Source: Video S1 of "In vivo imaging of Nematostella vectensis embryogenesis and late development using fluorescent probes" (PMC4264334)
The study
The authors inject mRNA for fluorescent probes into unfertilized eggs of the sea anemone Nematostella vectensis and film the living embryos by confocal microscopy, to test the probes as structural markers and follow cell behaviour during development.

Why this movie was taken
It gives a time series of cell division in a whole embryo, described as blastula stage. No mutant or drug treatment is mentioned. The embryo carries two probes: Lifeact-mTurquoise2 (cyan), which binds F-actin, and EB1-mVenus (yellow), a microtubule plus-end-binding protein used to show microtubules. The large left panel is the two-colour fluorescence overlay; the grey inset on the right is the same embryo, by phase contrast according to the caption. Embryos were at room temperature during imaging. No clock or scale bar is visible in the frames supplied. The paper mentions imaging for about 2 h at 1–2 frames per minute, but does not state this movie's exact timing.

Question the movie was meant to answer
What do the F-actin and microtubule signals do, where and when, in the cells and in the embryo as a whole over time?

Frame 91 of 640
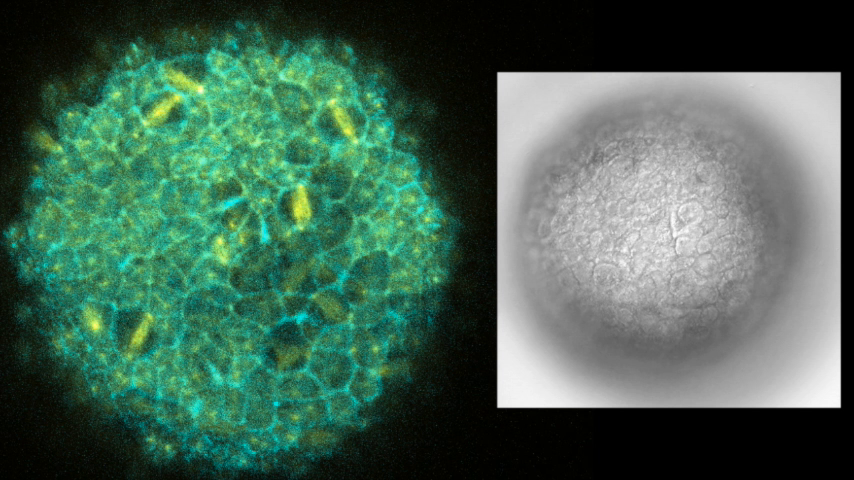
This embryo is an epithelium in the making: at the blastula stage, *Nematostella* cells form a single layer around a central cavity and must keep dividing without breaking the sheet. F-actin, reported by Lifeact-mTurquoise2, supports each cell's cortex and is expected to build the contractile ring that splits it. EB1-mVenus rides on growing microtubule ends, so it concentrates where many microtubules are polymerising, above all in mitotic spindles. The movie probes how these two systems alternate through the cell cycle, and whether cells divide together or independently.

At this moment the cells are out of step. Most are small and polygonal, outlined by cortical F-actin, with diffuse EB1 and scattered bright spots that are probably microtubule-organising centres. A minority carry compact, EB1-rich spindles, several lying lengthwise in the plane of the sheet, which would place both daughters within it. Cytoplasm around the clearest spindles is dim, perhaps because EB1 has moved onto spindle microtubules and organelles are excluded or rearranged. Similar dim, rounded cells without a clear spindle may be at another mitotic stage, or have spindles outside the optical section. Short, intense F-actin bars between some central cells could be cleavage furrows or new daughter-cell contacts; later frames must decide.

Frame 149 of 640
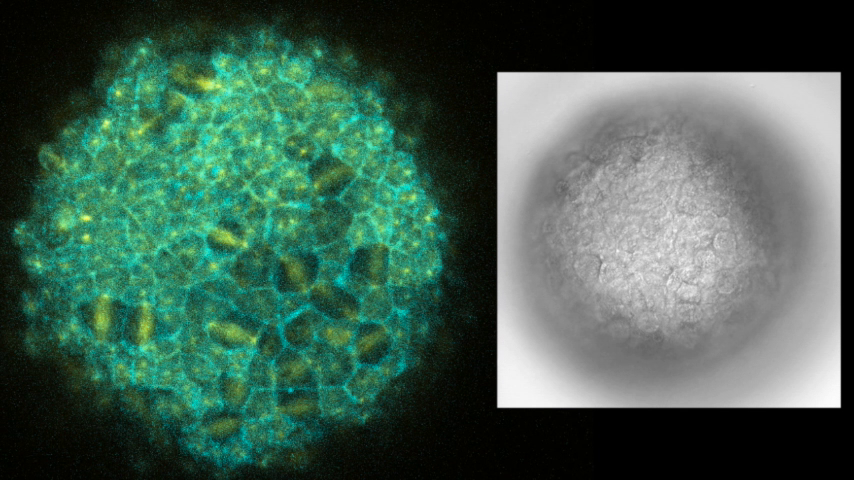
Cells on this face pass through mitosis in a staggered sequence, spending longer holding a spindle than splitting it. Near the upper edge, one spindle keeps its length for most of the interval, then stretches, thins and fades, as expected in anaphase. Its neighbour stays compact until it begins to fade at the end. Near the centre, a spindle parts into two EB1 masses, and an F-actin bar then appears between them, across the former spindle axis; the upper-right spindle gives way to a similar bar. This supports reading such bars as cleavage furrows maturing into daughter-cell contacts, and the earlier central bars do fade.

Other cells are entering division. Below the centre, paired EB1 spots, probably centrosomes, are replaced by a spindle. At the left edge two neighbours enter in turn: one pair flares and disperses into a diffuse body, and a second pair flares beside it. Division axes are also adjusted after assembly. One central spindle lengthens and turns before settling, and the outer of two lower-left spindles swings by about 50° until it lies parallel to its neighbour. Spindles now cluster in the lower half, suggesting loose regional timing, although unequal focus could contribute.

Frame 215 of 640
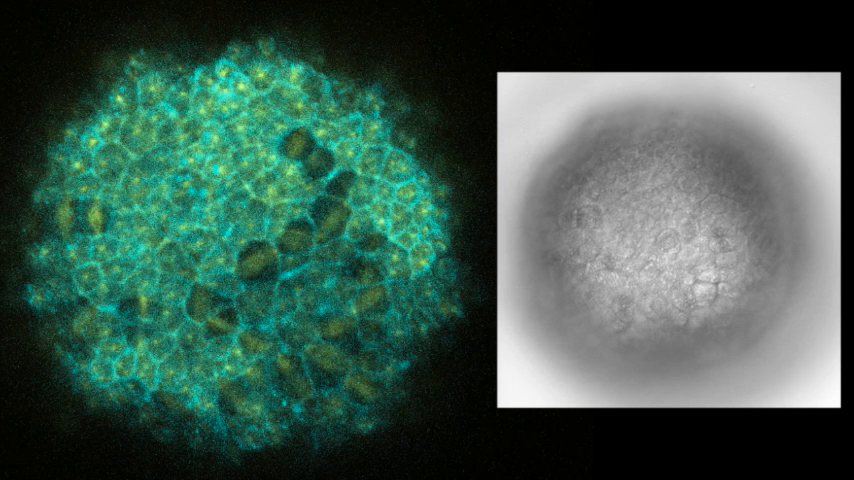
Two neighbours at the lower left repeat one division sequence in turn. Each holds its spindle, then stretches and thins it, with EB1 concentrating toward the ends. The outer cell goes first: its spindle parts and fades, and an F-actin bar then crosses the old axis. Its inner neighbour follows, and by now only a faint EB1 remnant is left. Their close timing could mean that they are sisters, but ancestry is not shown, and their axes became parallel only after the outer spindle turned, so shared geometry or tissue stress could explain the match. A spindle nearer the centre also gives way to a perpendicular F-actin bar, strengthening the furrow interpretation.

Farther up the left side, both cells that flared now hold spindles lying side by side, consistent with centrosomes separating before a longer wait, probably for chromosome attachment. Dim, rounded cells form a diagonal chain from the upper right to the centre, supporting regional timing. The chain mixes stages: a large cell near its upper end lengthens and parts into two smaller dim cells with an F-actin bar between them, while its neighbours still hold spindles. The lower right, already the dimmest area, dims further in both probes as its cells stand out in phase contrast; crowded mitotic cells with dim cytoplasm, surface bending or a focus shift could all contribute.

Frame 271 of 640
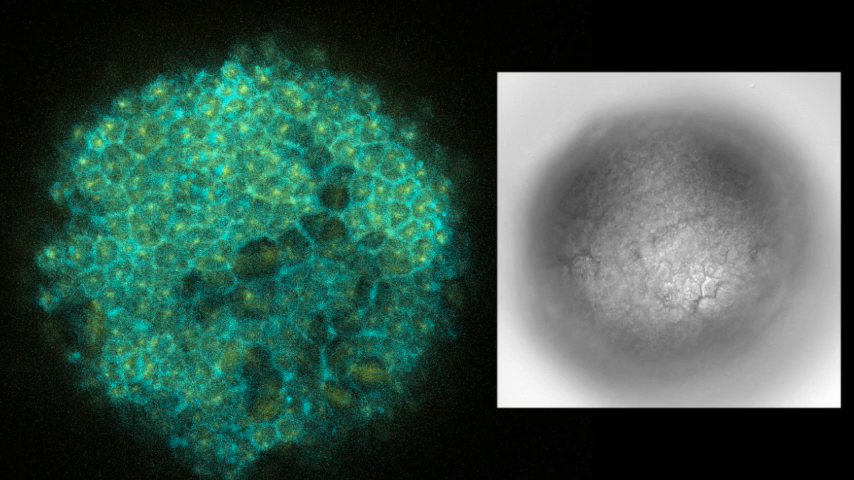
The chain of mitotic cells is finishing one cell at a time, and the sheet is bending as its cells divide. The two parallel spindles at the left edge, which arose one after the other, stretch and part together into paired EB1 masses, and an F-actin bar then crosses the inner one's former axis, again fitting a cleavage furrow. In the diagonal chain, the uppermost cell parts into two small dim bodies with an F-actin bar between them. A cell close to the centre divides next, then another below and left of the centre and one farther up the chain. Exits therefore do not run in order along the chain, which argues against a simple travelling wave. The central spindle holds for most of the interval and stretches only at the end. Below it, a bright EB1 pair appears abruptly, disperses, then yields to a spindle, so entry continues there.

Across the upper and right side, most cells now show one small EB1 spot within an F-actin outline, consistent with interphase.

Phase contrast reveals deeper clefts at the left and lower right, and the embryo's outline becomes notched, at the left exactly where the paired cells divide. Mitotic rounding could loosen the surface locally; *Nematostella* blastulae are also known to fold in and out with cleavage cycles. Tissue leaving focus probably contributes to the dimming.

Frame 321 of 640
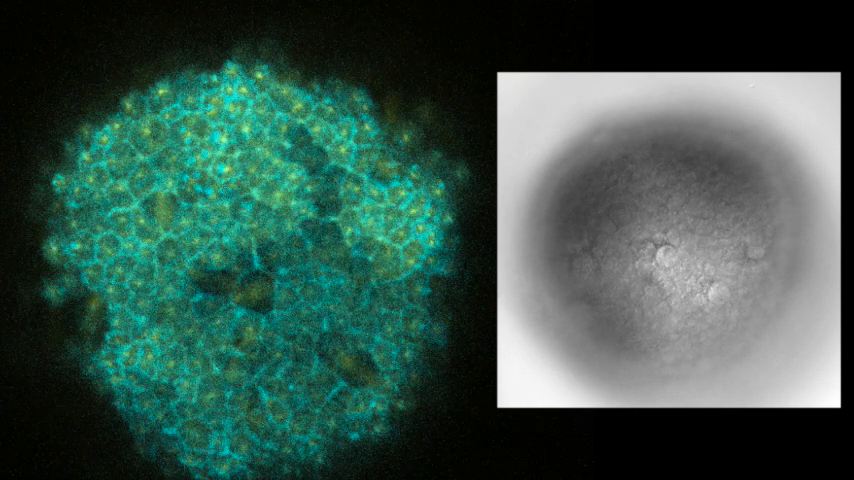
The lower half is emptying of mitotic cells as they finish dividing, while entry continues elsewhere. The stretched central spindle separates, leaving two dim bodies, and an F-actin bar then appears between them, again fitting a cleavage furrow. Below it, spindles near the lower margin part and fade and similar bars follow; one at the lower right is only now lengthening. Two neighbouring cells just below the central bar hold spindles within dim cytoplasm, and the left one has begun to stretch. On the upper left and upper right, brief EB1 flares precede new spindles, the upper-right one faint, probably centrosomes boosting microtubule growth at mitotic entry.

Phase contrast shows the lower-right clefts smoothing while domed cells emerge at the centre and right. The central dome roughly matches the spindle-bearing cells, favouring local mitotic rounding, with surfaces flattening again after division. The upper-right dim strip persists although its spindles are gone, and it is built of daughters of the cells that divided there, still separated by their F-actin contacts. Dim cytoplasm therefore outlasts mitosis here, perhaps because these cells recover slowly or sit in a shallow groove outside the optical section.

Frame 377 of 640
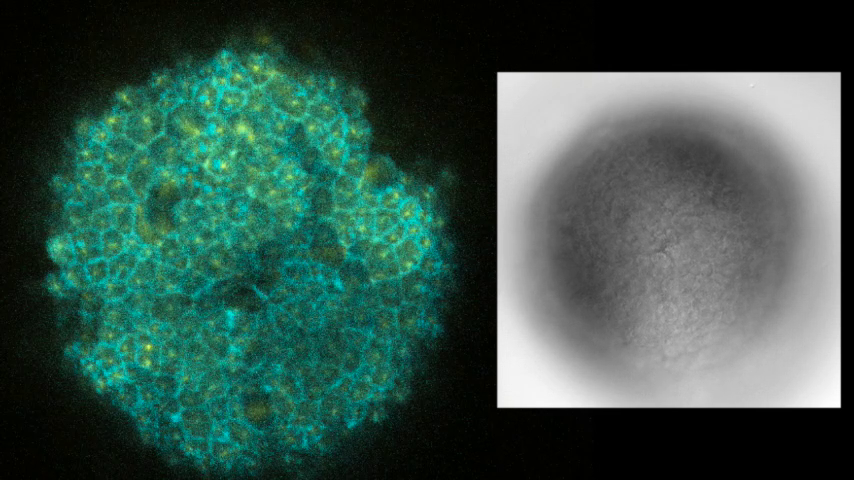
Entry into mitosis shifts to the upper half and right while the central cells finish. The two central neighbours divide in succession: the left one loses its spindle and gains an F-actin bar, while the right one keeps its spindle longer, then stretches it into two separated EB1 masses. By now an F-actin bar crosses that old axis, again fitting a cleavage furrow. Phase contrast shows the central dome sinking over the same period, and the lower-right dome flattening as its spindle disappears, strengthening the link between rounding and mitosis.

In the upper half, two EB1 pairs flare one after another and quickly give way to spindle-like bodies; right of centre, a fainter pair also becomes a spindle. A new bright pair at the lower left probably marks another entry. The older upper-left spindle turns, then stretches until its cell is drawn into two dim bodies, as expected in anaphase. A neighbour touching it, whose EB1 pair flared in mid-interval, has meanwhile formed a spindle of its own. By contrast, the upper-right spindle persists in a bulging cell, probably still in metaphase. Division is therefore staggered locally, without one synchronous pulse across this face.

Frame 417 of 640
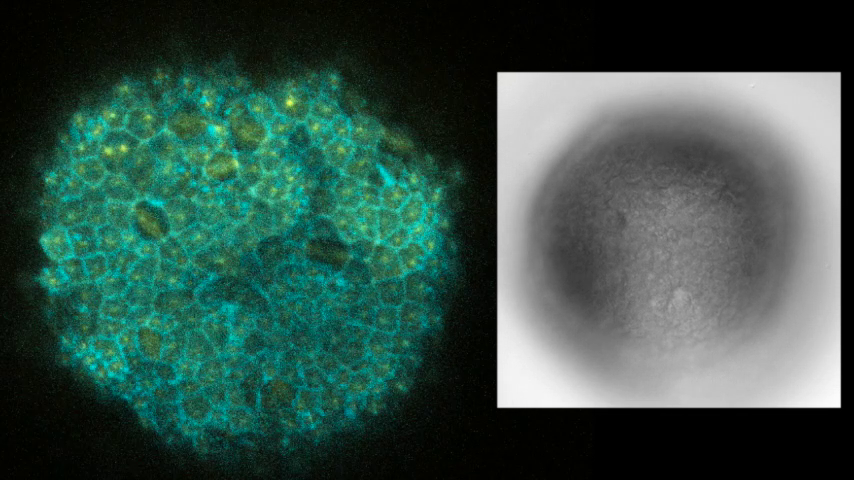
Cells in the upper half now hold mitotic spindles together, while the upper-right cell finishes dividing. Its spindle thins and fades early, and by now an intense F-actin bar lies at that site, again fitting a cleavage furrow. The notch beside it fills in, consistent with the surface relaxing after division. An abrupt late change in outline, which also brings another spindle into view beyond the bar, suggests movement or a focus shift contributes.

The two upper spindle-like bodies sharpen into compact spindles. A third forms below them after local EB1 flares, and another pair beside it flares and then dims. At the lower left, the EB1 pair gives way to a faint spindle; a new pair at the upper left probably marks another entry. Near the lower margin, a spindle separates into two bodies, and an F-actin bar starts to form between them.

On the upper left, the stretched cell completes its split into two dim bodies, one of which then brightens into the sheet. The compact spindle left beside them belongs to the neighbour that entered mitosis later, and it holds to the end of the interval. The spindle right of centre also holds and only now begins to lengthen. Metaphase is long between rapid entry and exit.

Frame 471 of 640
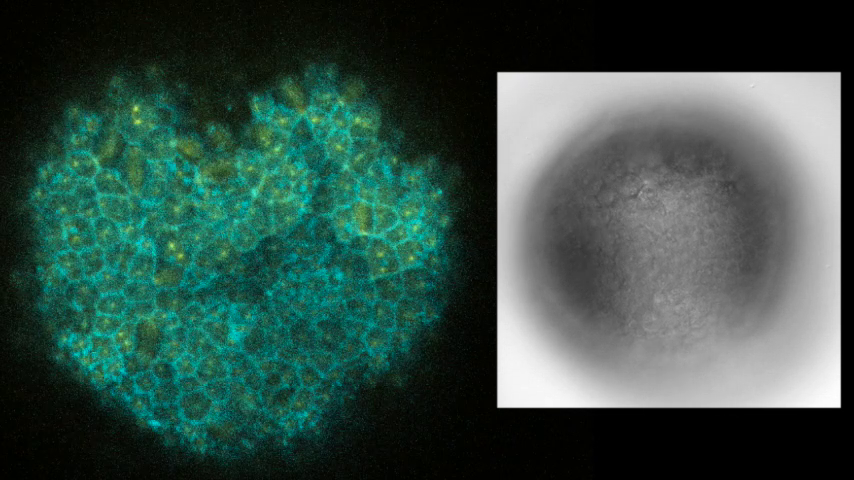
Two cells on opposite sides of the centre, on the upper left and right of centre, enter anaphase almost together. Both had also flared and entered mitosis at about the same time, so they kept step although they are not neighbours. Each spindle stretches and loses definition, and then two dim, separate daughters appear. The daughters brighten into the surrounding sheet more gradually, probably as cytoplasm and organelles redistribute and the cells flatten. Rapid separation after prolonged waiting would fit a checkpoint-controlled metaphase, and jellyfish embryos are known to have a working spindle checkpoint during cleavage (PMC7290841), but nothing here reports checkpoint activity. The lower-left spindle, which entered later, stays compact almost to the end.

Entry continues above and to the right. An EB1 pair flares between the upper spindles and soon becomes another spindle; pairs on the upper left and right are likewise followed by spindles. Newer pairs appear on the left. The intense upper-right F-actin bar fades, as expected when a furrow matures into an ordinary contact.

The upper notch deepens around the clustered mitotic cells, while phase contrast shows rounded cells emerging there and the outer outline staying smooth. The sheet is therefore probably dipping out of the optical section, perhaps because mitosis loosens it locally, though embryo movement could contribute.

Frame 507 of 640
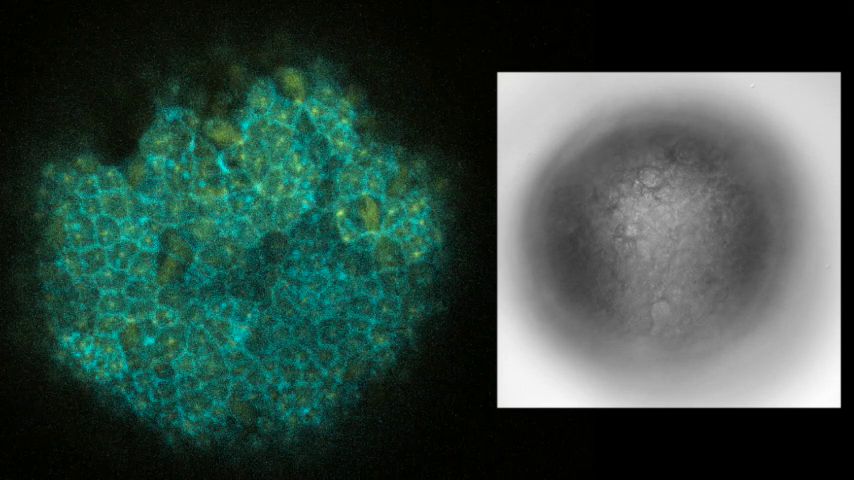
The upper cluster now leaves mitosis as its neighbours enter it. Two compact spindles beside the old notch lose definition, at least one drawing out into a dim elongated body, and F-actin bars then sharpen there, again fitting cleavage furrows. A spindle within the old notch sharpens as the notch fills and holds to the end, as does the one on the right, where a nearby EB1 pair flares and is followed by a new spindle.

At the lower left, the compact spindle parts into two EB1 masses early in the interval, and a bright F-actin band then separates two dim bodies, so that cell divides. Another spindle appears beside it afterwards, in a neighbouring cell. Near the left centre a pair brightens briefly, then becomes a diffuse body. Below it, two dim neighbours separated by an F-actin border each hold an EB1 body: the lower an older spindle, the upper one following a flare at the start of the interval. They are more likely two adjacent mitotic cells than one cell in anaphase.

The upper notch fills as its cells divide, while a new one opens to its left, swallowing a flaring pair and probably one spindle. This fits a dip that travels with mitotic cells and flattens behind them, and phase contrast shows more rounded cells spreading downward. Embryo rotation could contribute, since the outer outline stays smooth.

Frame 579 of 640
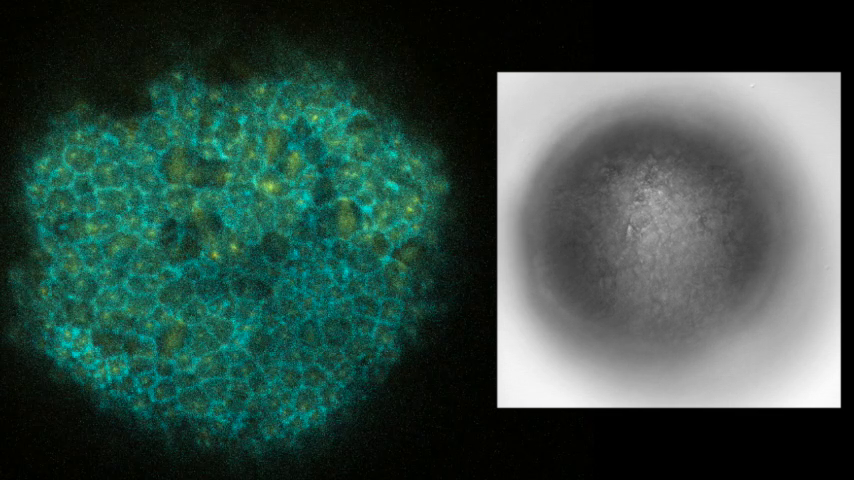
Mitosis passes through the upper and central cells in overlapping turns, and the sheet flattens behind it. At the left centre, the lower of two dim neighbours loses its EB1 first, while the upper keeps a compact spindle for most of the interval. It then loses its EB1 too and becomes two dim bodies, probably daughters. Their right neighbour's diffuse EB1 body compacts into a spindle, holds, then breaks up abruptly. Above, one spindle completes a similar sequence while another body compacts beside it.

At the lower left, the spindle that formed beside the earlier division stays compact, then parts into two EB1 masses, as expected in anaphase; an adjacent spindle on its inner side persists. On the right, the spindle that had held since before this interval also separates into two EB1 masses, and a neighbouring one compacts and takes over as the clearest spindle there. Successive neighbours are thus dividing in the same places, each after a similar wait.

Entry continues: flares near the upper centre are followed by two spindles, and a fresh EB1 pair appears below the exiting central cells.

The left notch largely fills, and phase contrast shows rounded cells becoming less prominent, supporting post-mitotic flattening. The face also broadens leftward, so a shift of the embryo or focal plane probably contributes.

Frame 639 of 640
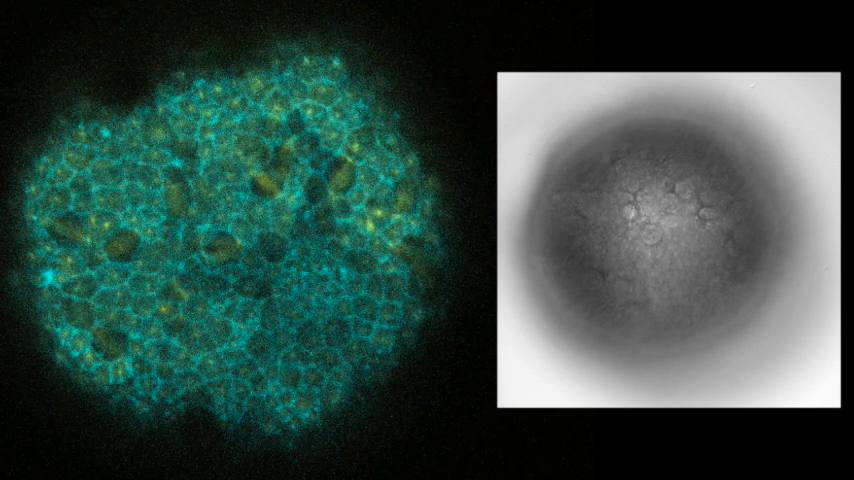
The embryo ends the movie still dividing in overlapping local turns, with entry, metaphase and exit visible side by side. The EB1 pair below the centre disperses into a diffuse body, then compacts into a spindle, probably as centrosomal microtubules gain access to chromosomes after nuclear-envelope breakdown. Another pair, left of centre, flares and becomes an elongated spindle while the older spindle above it dims and is lost. In the upper cluster, the last flare becomes a third spindle; the top one then stretches and fades, its neighbour dims, and the newest persists. On the right, the spindle that took over from its neighbour separates into two EB1 masses, while fresh EB1 flares appear near the right edge.

At the lower left, the inner spindle also separates into two EB1 masses at about the same time. A third cell, farther out, meanwhile forms its own compact spindle, which remains at the end. These neighbours have entered and left mitosis one after another, so a spindle that seems permanent at one site is a succession of cells.

Phase contrast shows rounded cells and clefts returning around the upper mitotic cluster, supporting repeated local rounding rather than lasting flattening. A new lower notch lacks obvious mitotic cells, however, so folding or movement must also shape the outline.

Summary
This blastula adds cells while keeping a continuous epithelial sheet, by alternating two cytoskeletal systems in each cell. Between divisions, F-actin outlines polygonal cells that often carry one small EB1 spot, probably a microtubule-organising centre. At mitotic entry, paired EB1 spots flare, disperse and give way to a spindle within dim, rounded cytoplasm. The spindle holds, sometimes turning, then stretches, parts and fades, and an F-actin bar often appears across its former axis, fitting cytokinesis. Daughters can stay dim long afterwards.

Cells did this in staggered local groups. At frame 91 spindles were scattered; from 149 to 321 nearly all lay in the lower half and a diagonal chain, with almost none in the upper half after 215. Entry then moved to the upper half and right (321–471), and overlapping turns there and at the lower left continued to 639. The surface bulged and notched repeatedly, partly alongside mitotic clusters. The movie holds about 147 acquired images; if the paper's general rate of 1–2 per minute applies, it covers roughly 75–150 min.

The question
The movie answers this partly. At cell level the sequence is fairly clear: EB1 moves from interphase spots to paired flares, spindle and separated masses, while F-actin persists at cell borders and forms bars after spindle exit. Frames 91–149, 181–241 and 271–321 show this best, and the fading of the upper-right bar by 471 supports maturation into an ordinary contact. At embryo level, division is locally clustered and asynchronous, with activity shifting between regions. This fits earlier reports of non-synchronous cleavage in *Nematostella* (PMC4476184), although others describe early divisions as synchronous (PMC9012326). One optical section of one face cannot establish whole-embryo order. EB1 signal fell by about 40% over the movie and F-actin signal by about 20%, probably partly bleaching, so late spindles look weaker. Surface bending and focus shifts hide cells, and furrow ring closure was not resolved.

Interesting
1. Mitotic clusters coincide with surface relief. Bulges and clefts accompanied several clusters (271, 321, 507, 639), so rounding may locally loosen the sheet; polarity proteins are known to leave cell contacts during *Nematostella* divisions (PMC9012326). Confidence is moderate: the lower notch at 639 lacked obvious mitotic cells. Volumetric imaging with a membrane marker, plus mitotic arrest or reduced actomyosin contractility, would separate rounding from folding and movement.

2. Mitosis took a similar time in different cells. In ten cells that could be followed, the interval from EB1 flare to spindle parting was 76–102 movie frames, about 20–27 acquired images (perhaps 10–27 min), whereas parting took only a few images. Staggering therefore comes mainly from when cells enter. A fixed mitotic timer or a routinely satisfied spindle checkpoint could set the wait; the movie reports neither. Labelled chromosomes with known timing, and Mps1 inhibition, would distinguish them.

3. Neighbouring cells sometimes shared spindle axes and close timing, as at the left around 149–241, where two cells flared in turn but parted together. They could be sisters inheriting cell-cycle phase, or neighbours sharing tissue stress. At the lower left the outer spindle turned into line with its neighbour (121–149), so matching axes alone do not show sisterhood, and two distant cells also kept step (345–430). Confidence is low. Lineage tracking from earlier cleavage, compared with unrelated neighbours and with local laser cuts, would distinguish these.

